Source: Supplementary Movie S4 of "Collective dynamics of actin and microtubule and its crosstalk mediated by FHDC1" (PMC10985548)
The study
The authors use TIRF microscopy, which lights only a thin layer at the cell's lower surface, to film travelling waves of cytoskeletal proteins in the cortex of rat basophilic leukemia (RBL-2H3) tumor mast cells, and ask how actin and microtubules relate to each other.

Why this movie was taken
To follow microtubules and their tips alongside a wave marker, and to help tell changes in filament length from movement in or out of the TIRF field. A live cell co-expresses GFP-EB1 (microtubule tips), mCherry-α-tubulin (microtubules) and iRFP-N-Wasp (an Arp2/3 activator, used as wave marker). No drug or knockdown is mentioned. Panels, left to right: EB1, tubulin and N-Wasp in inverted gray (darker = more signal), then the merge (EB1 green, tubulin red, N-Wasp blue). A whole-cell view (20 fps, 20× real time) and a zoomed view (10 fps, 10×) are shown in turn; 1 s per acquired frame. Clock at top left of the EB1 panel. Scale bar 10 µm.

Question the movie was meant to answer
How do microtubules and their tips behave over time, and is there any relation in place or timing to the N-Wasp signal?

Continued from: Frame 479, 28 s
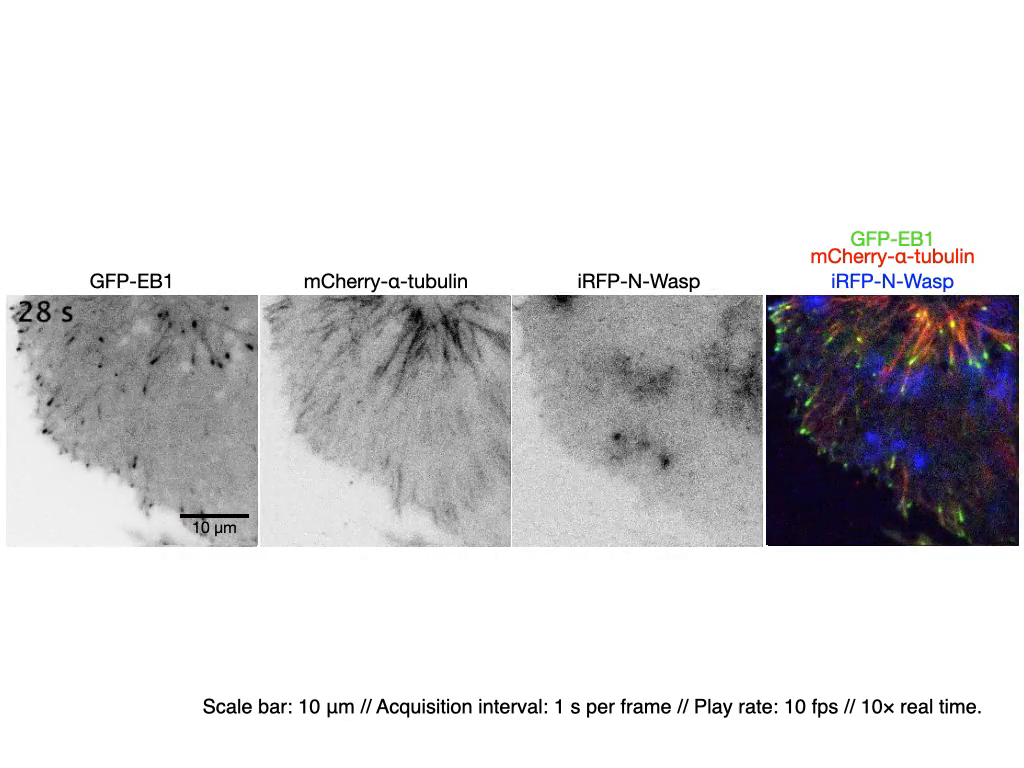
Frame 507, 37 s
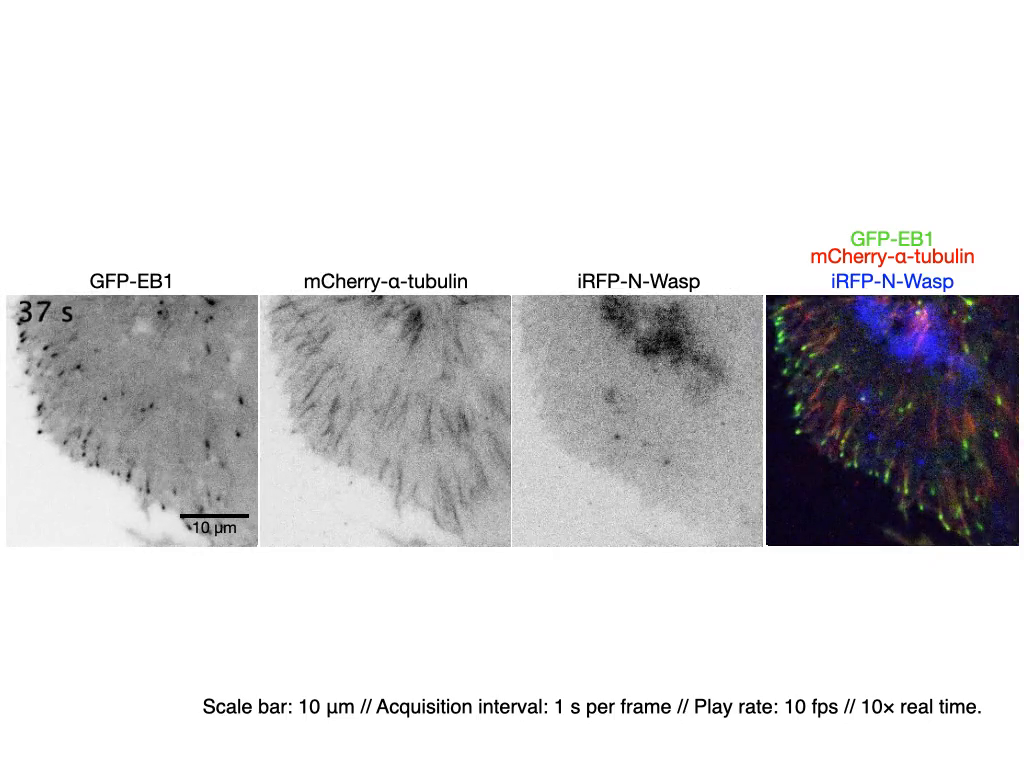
The wave now strips the aster as the cortex behind it regains its microtubules. N-Wasp strengthens into an arc around the aster by 32 s and closes on its centre by 37 s, moving about 6 µm in 9 s, slower than the earlier ~1 µm/s.

The arms still carry EB1 at their outer ends at 28 s. These comets dim from 29 s, most vanish by 31-32 s, and the arms dwindle to a short stub by 37 s. Several comets keep moving outward, about 0.3 µm/s, until they fade, while the tubulin behind them is already dimming. A shrinking plus end could not do that, so at least these filaments were probably lifted while still growing; others may have shrunk after their comets were lost.

Behind the wave, streaks appear from about 31 s and sharpen by 37 s across a broad zone. Comets multiply at the margin, yet many inner streaks lack one at their visible ends. Those segments are probably existing lattice settling back rather than fresh growth. The fixed N-Wasp puncta dim as the wave leaves, again suggesting wave-responsive sites.

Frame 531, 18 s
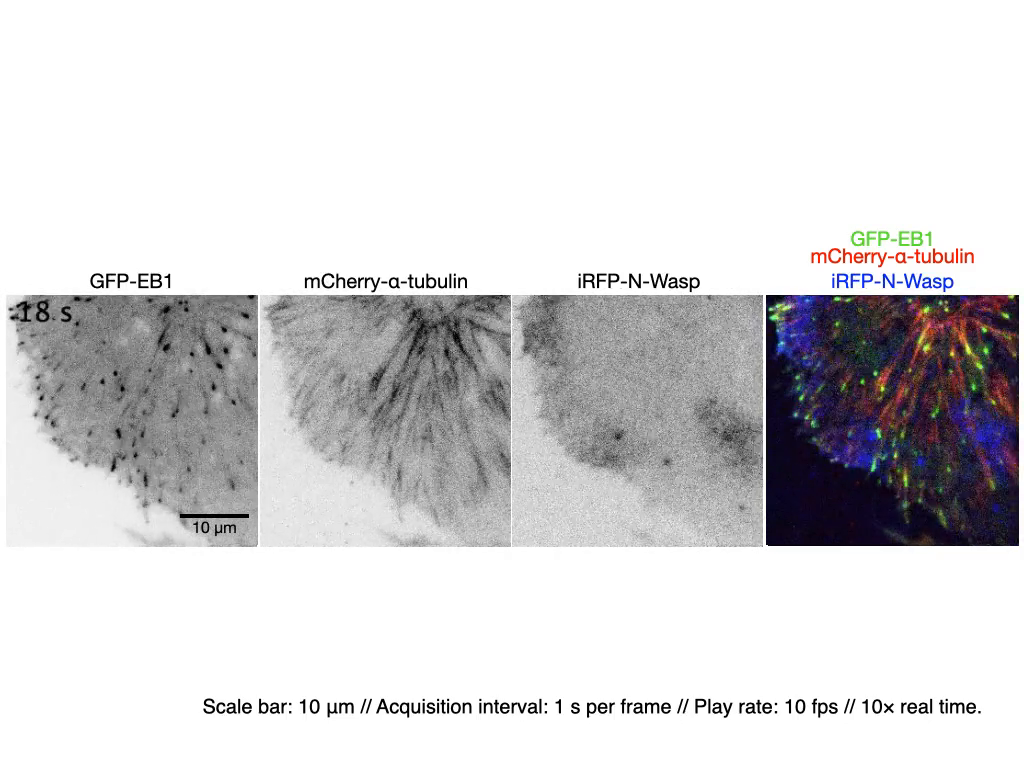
The wave burns out beside the aster, and the last visible central microtubules go with it. N-Wasp still covers the aster's short tubulin stub at 37 s. The patch then mostly shrinks in place, edging only about 3-4 µm inward by 44 s, while a side fragment separates at 38 s and fades by about 41 s. The stub dims to almost nothing over 40-44 s, again trailing N-Wasp by a few seconds. Probably the membrane ahead is not excitable, so N-Wasp is shed without a new front replacing it.

Meanwhile the outer filaments sharpen and keep EB1 at many marginward ends, so those plus ends grow while the centre is dark.

A faint N-Wasp band at 44 s appears in lower cortex near where the wave gathered at 18-22 s. That suggests roughly 20-25 s for re-excitation, during which filaments return. The replay at 18 s shows the starting state: no central N-Wasp, and a full aster dotted with comets.

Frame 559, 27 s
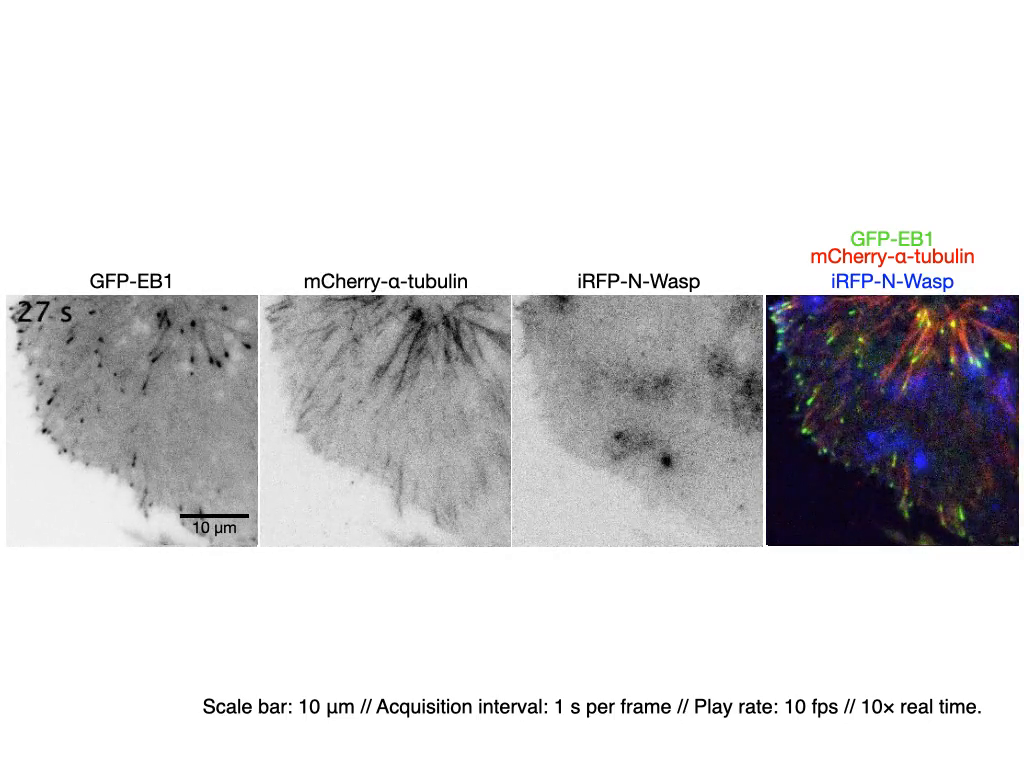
The N-Wasp wave leaves behind a microtubule-poor cortex that outlasts N-Wasp itself, so N-Wasp is probably not the direct obstacle. In this replay, patches at the lower flank and on the eared side join across the lower cortex by 20-21 s. From 23 s the inner edge moves toward the aster, while the fixed puncta remain behind. By 27 s N-Wasp has dropped between this inner band and the puncta, yet few filaments or comets are visible there. Actin built by Arp2/3 would explain the persistence, though it is not imaged here: in other mast-cell recordings N-Wasp leads Arp3 by about 2.8 s and Arp3 leads F-actin by about 2.3 s (PMC11378572).

At the lower margin, short filament segments still carry EB1 at their outer ends at 27 s. Growing tips beyond a missing middle favour lifting over plus-end shrinkage, with severing still possible.

The upper flank margin cycles out of step with the lower cortex: its N-Wasp fades after about 24 s. Its filaments have not become clearer by 27 s, as expected if recovery lags N-Wasp loss.

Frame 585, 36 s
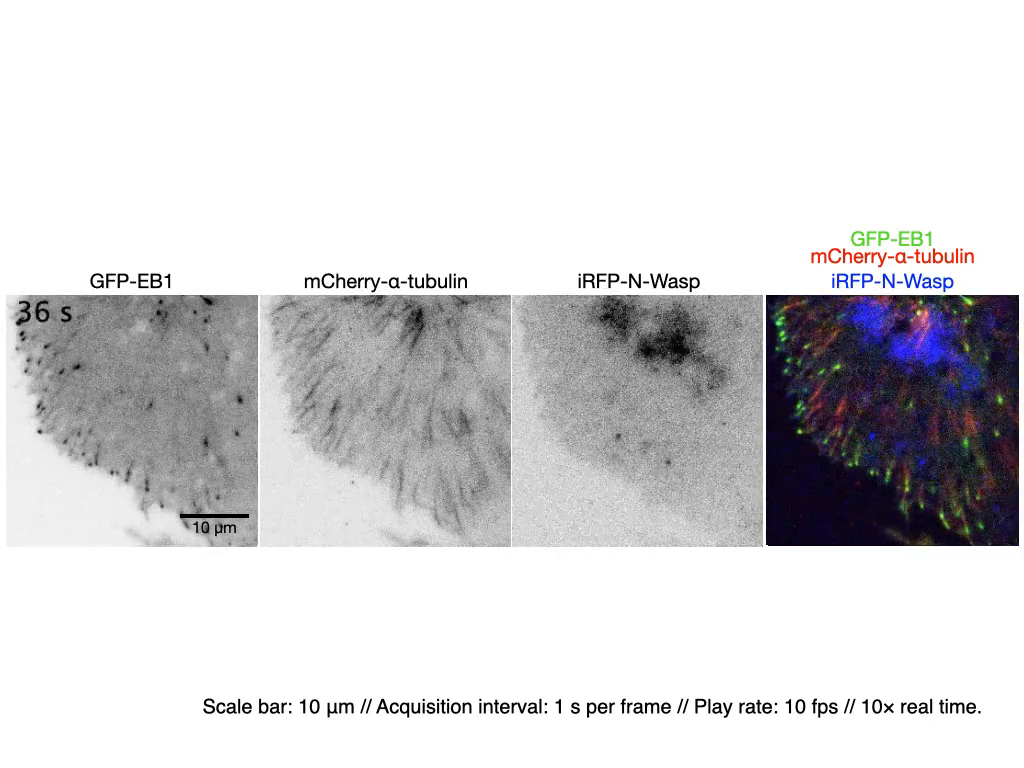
This replay shows the exclusion and recovery running together, with the aster losing its arms while the cortex behind the wave regains filaments. The N-Wasp band is faint at 27 s but strengthens by 31 s and joins the eared-side patch in an arc by 32-33 s. The wave is therefore recruiting N-Wasp as it moves inward, not just passing on a fixed amount. By 36 s the arc has broken into central patches and a weaker fragment.

Aster arms and their comets fade from about 28-29 s, leaving a short stub overlapped by N-Wasp. A small pocket inside the arc is poor in both N-Wasp and tubulin, so filament loss may extend beyond N-Wasp's footprint. Stiff filaments pried up farther out could tilt away there, but shrinkage fits too.

Meanwhile, filament segments reappear across roughly 10 µm of lower cortex within about 5 s, too broad and fast for growth from the aster. This again favours resettling, with marginal comets adding growth.

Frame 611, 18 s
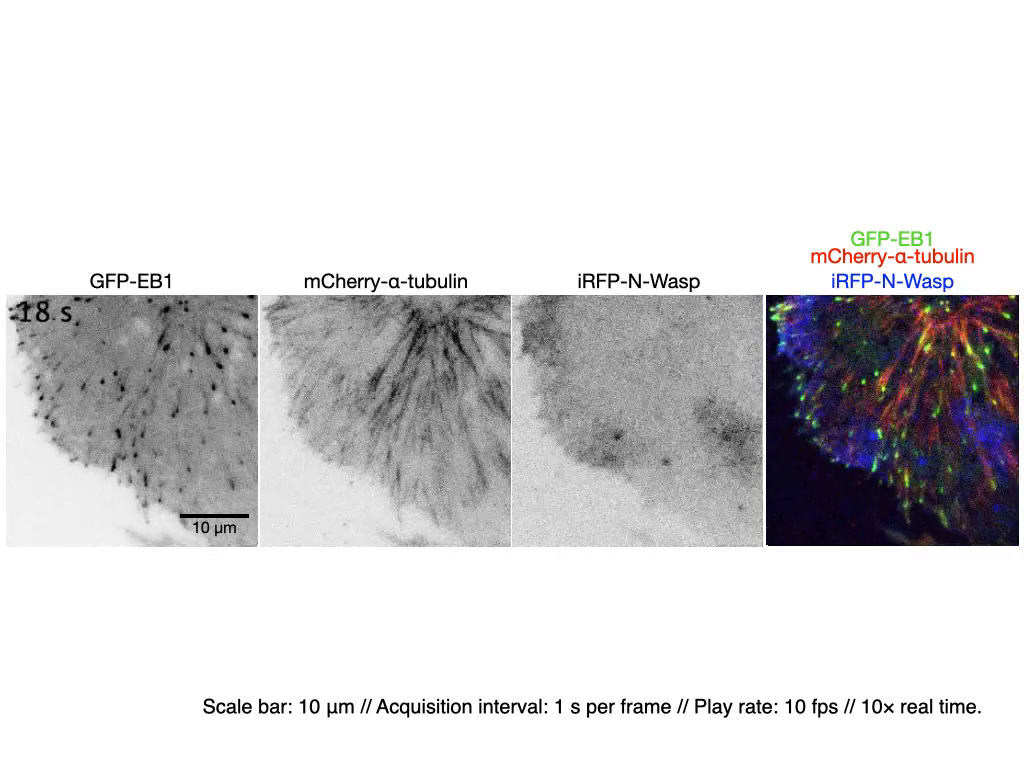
The wave dies out beside the aster while most of the cortex behind it refills with microtubules. N-Wasp shrinks to one central patch by 43 s and the aster's stub nearly vanishes, as in the earlier replay, while outer filaments sharpen.

A weak N-Wasp patch also flickers in the lower cortex nearer the flank from about 36 to 41 s, some 16 s after the main band peaked there and at about half its gain. N-Wasp here probably fell short of the threshold for a full wave, perhaps because the membrane was still refractory. Tubulin at this spot had begun to rise by 35 s but slips back by 41-43 s, while neighbouring filaments keep sharpening. Even weak recruitment may therefore delay recovery locally, although the dip is small.

More EB1 comets appear several µm inside the flank margin by 39-41 s, so growth is not confined to the edge; growing tips settling back could also add some.

The return to 18 s is the replay, with the full aster before the wave, not recovery from this loss.

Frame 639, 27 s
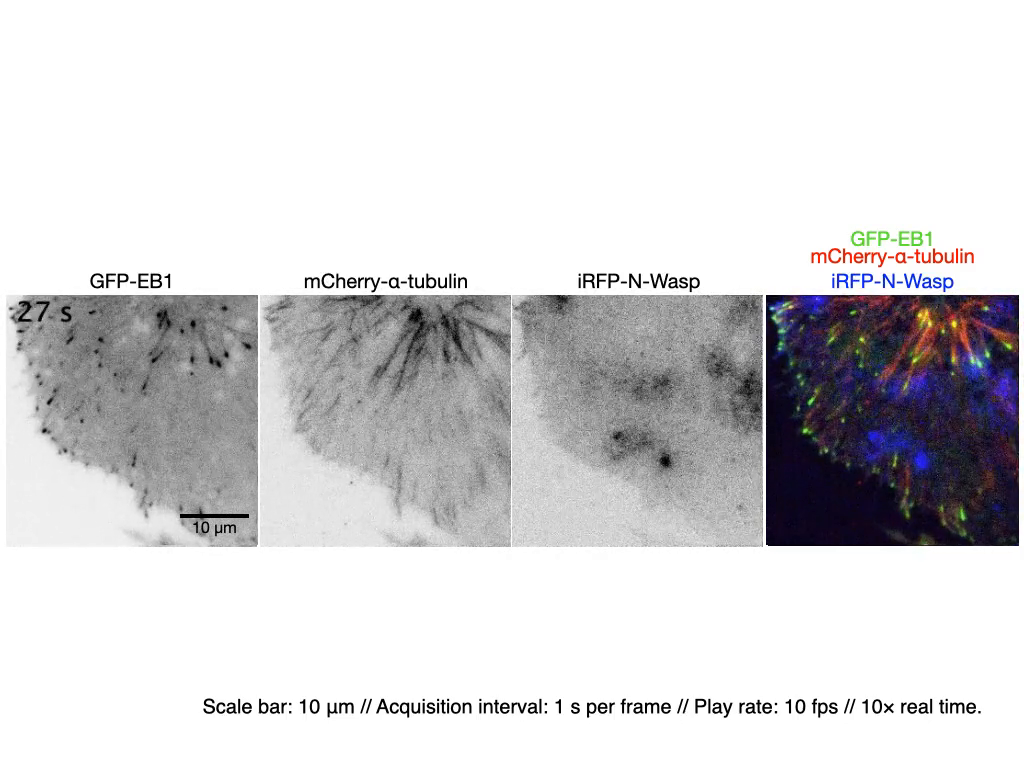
This replay best resolves which microtubules survive at the wave's leading side: mostly ones still growing toward it. N-Wasp joins into a band at 21-22 s. By 25-27 s the band has split into a weak inner front near the aster and a remnant around the fixed puncta, so the membrane between has shed N-Wasp first while the front moves on.

By 27 s the long arms seen at 18 s have lost their outer lengths, and what remains of the aster ends close to the inner front. Several of these arms, especially toward the eared side, carry EB1 at their visible ends. A filament lifted partway along would show a bare end, and a shrinking one would lack a comet, so these are probably shorter microtubules whose plus ends have not yet met the probable actin barrier that follows N-Wasp. They do not reveal how the longer filaments were lost; the arms that end without comets remain compatible with lifting or shrinkage.

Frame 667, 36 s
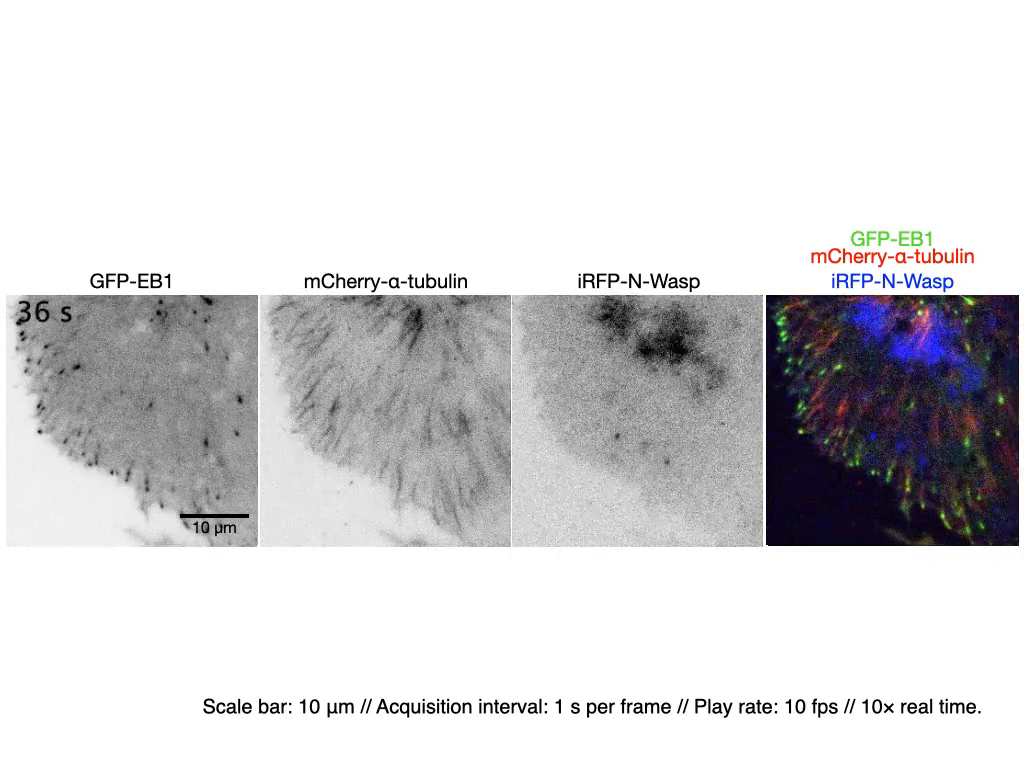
The growing microtubules left at the wave's leading side keep growing as the N-Wasp front meets them, then drop out of view. At 27 s several aster arms end in EB1 comets. As N-Wasp builds into a strong band at their ends, these comets dim at 29-30 s and most are gone by 31-32 s. Those that can be followed move outward until they fade and none turns back, while the tubulin behind them is already dimming. The visible arms then retreat over several seconds, from about 13 µm to a stub of 6-7 µm by 36 s, roughly keeping pace with the front.

A plus end in catastrophe should lose its comet first and then its lattice from the tip inward. Growth that persists over a dimming lattice instead favours lifting of these filaments, progressing inward with the front, as in the outer cortex. Shrinkage after the comets disappear cannot be excluded.

Behind the front, streaks return together across the lower cortex by 33-36 s, mostly without comets in their inner parts, which again supports resettling. A few interior comets on the eared side show that some growth resumes there too, or that growing tips have settled back.

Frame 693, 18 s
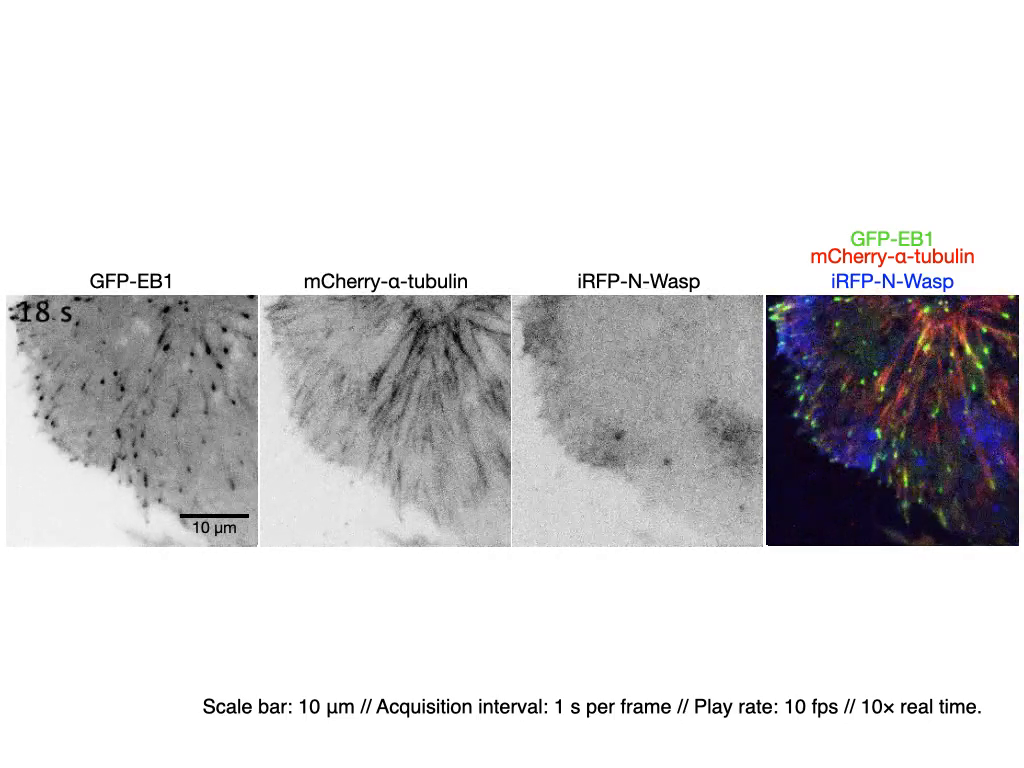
The wave collapses toward the aster's centre, and the microtubules it displaced there have not returned by 43 s. N-Wasp splits by 39 s into a central patch and an eared-side fragment. The fragment fades by about 41 s, yet few filaments reappear in its place by 43 s, again suggesting that an obstacle, probably Arp2/3-built actin, outlasts N-Wasp. The aster's 6-7 µm stub also dims almost to background by 41-43 s under the remaining patch; shrinkage and lifting both remain possible.

Farther out, recovered filaments mostly sharpen where they lie, and their inner ends do not advance clearly toward the aster. This fits lattice settling closer to the membrane. EB1 comets multiply along the flank and lower margin, including several µm inside the edge, so polymerisation also contributes, although returning tips may add to the count.

The replay at 18 s gives the opposite arrangement: long, comet-dotted aster arms with N-Wasp confined to outer cortex.

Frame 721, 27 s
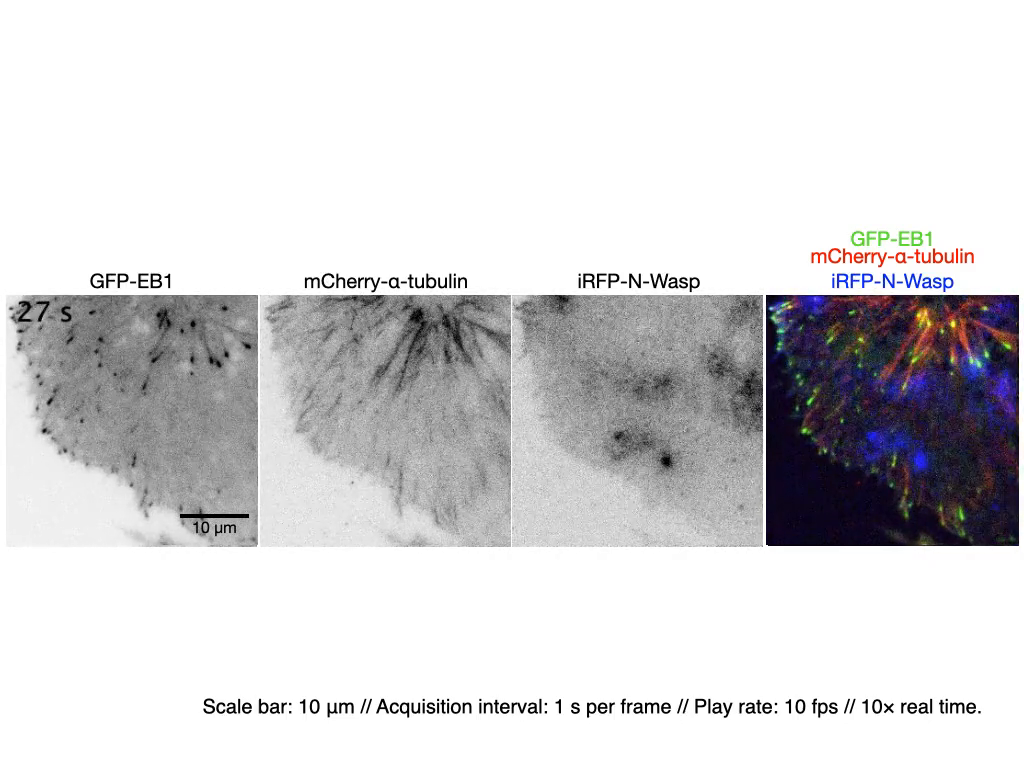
The N-Wasp wave clears microtubules sector by sector, and this replay supplies a useful control. Over 18-27 s the lower cortex, where N-Wasp gathers into a band at 20-22 s, loses nearly all its interior comets and filaments by 24-26 s. The adjoining cortex inside the flank margin, which the band does not cross, keeps its filaments and several comets. This again argues for a local cortical cause.

On the eared side, N-Wasp overlaps long filaments at 18 s, weakens there, and is strong closer to the aster by 26-27 s, leaving thinned tubulin behind. Several aster arms now end in EB1 comets at or within the edge of this N-Wasp. Polymerisation thus seems to survive first contact with N-Wasp, fitting a delayed effect, although this interval cannot show whether those tips will stall, shrink or lift.

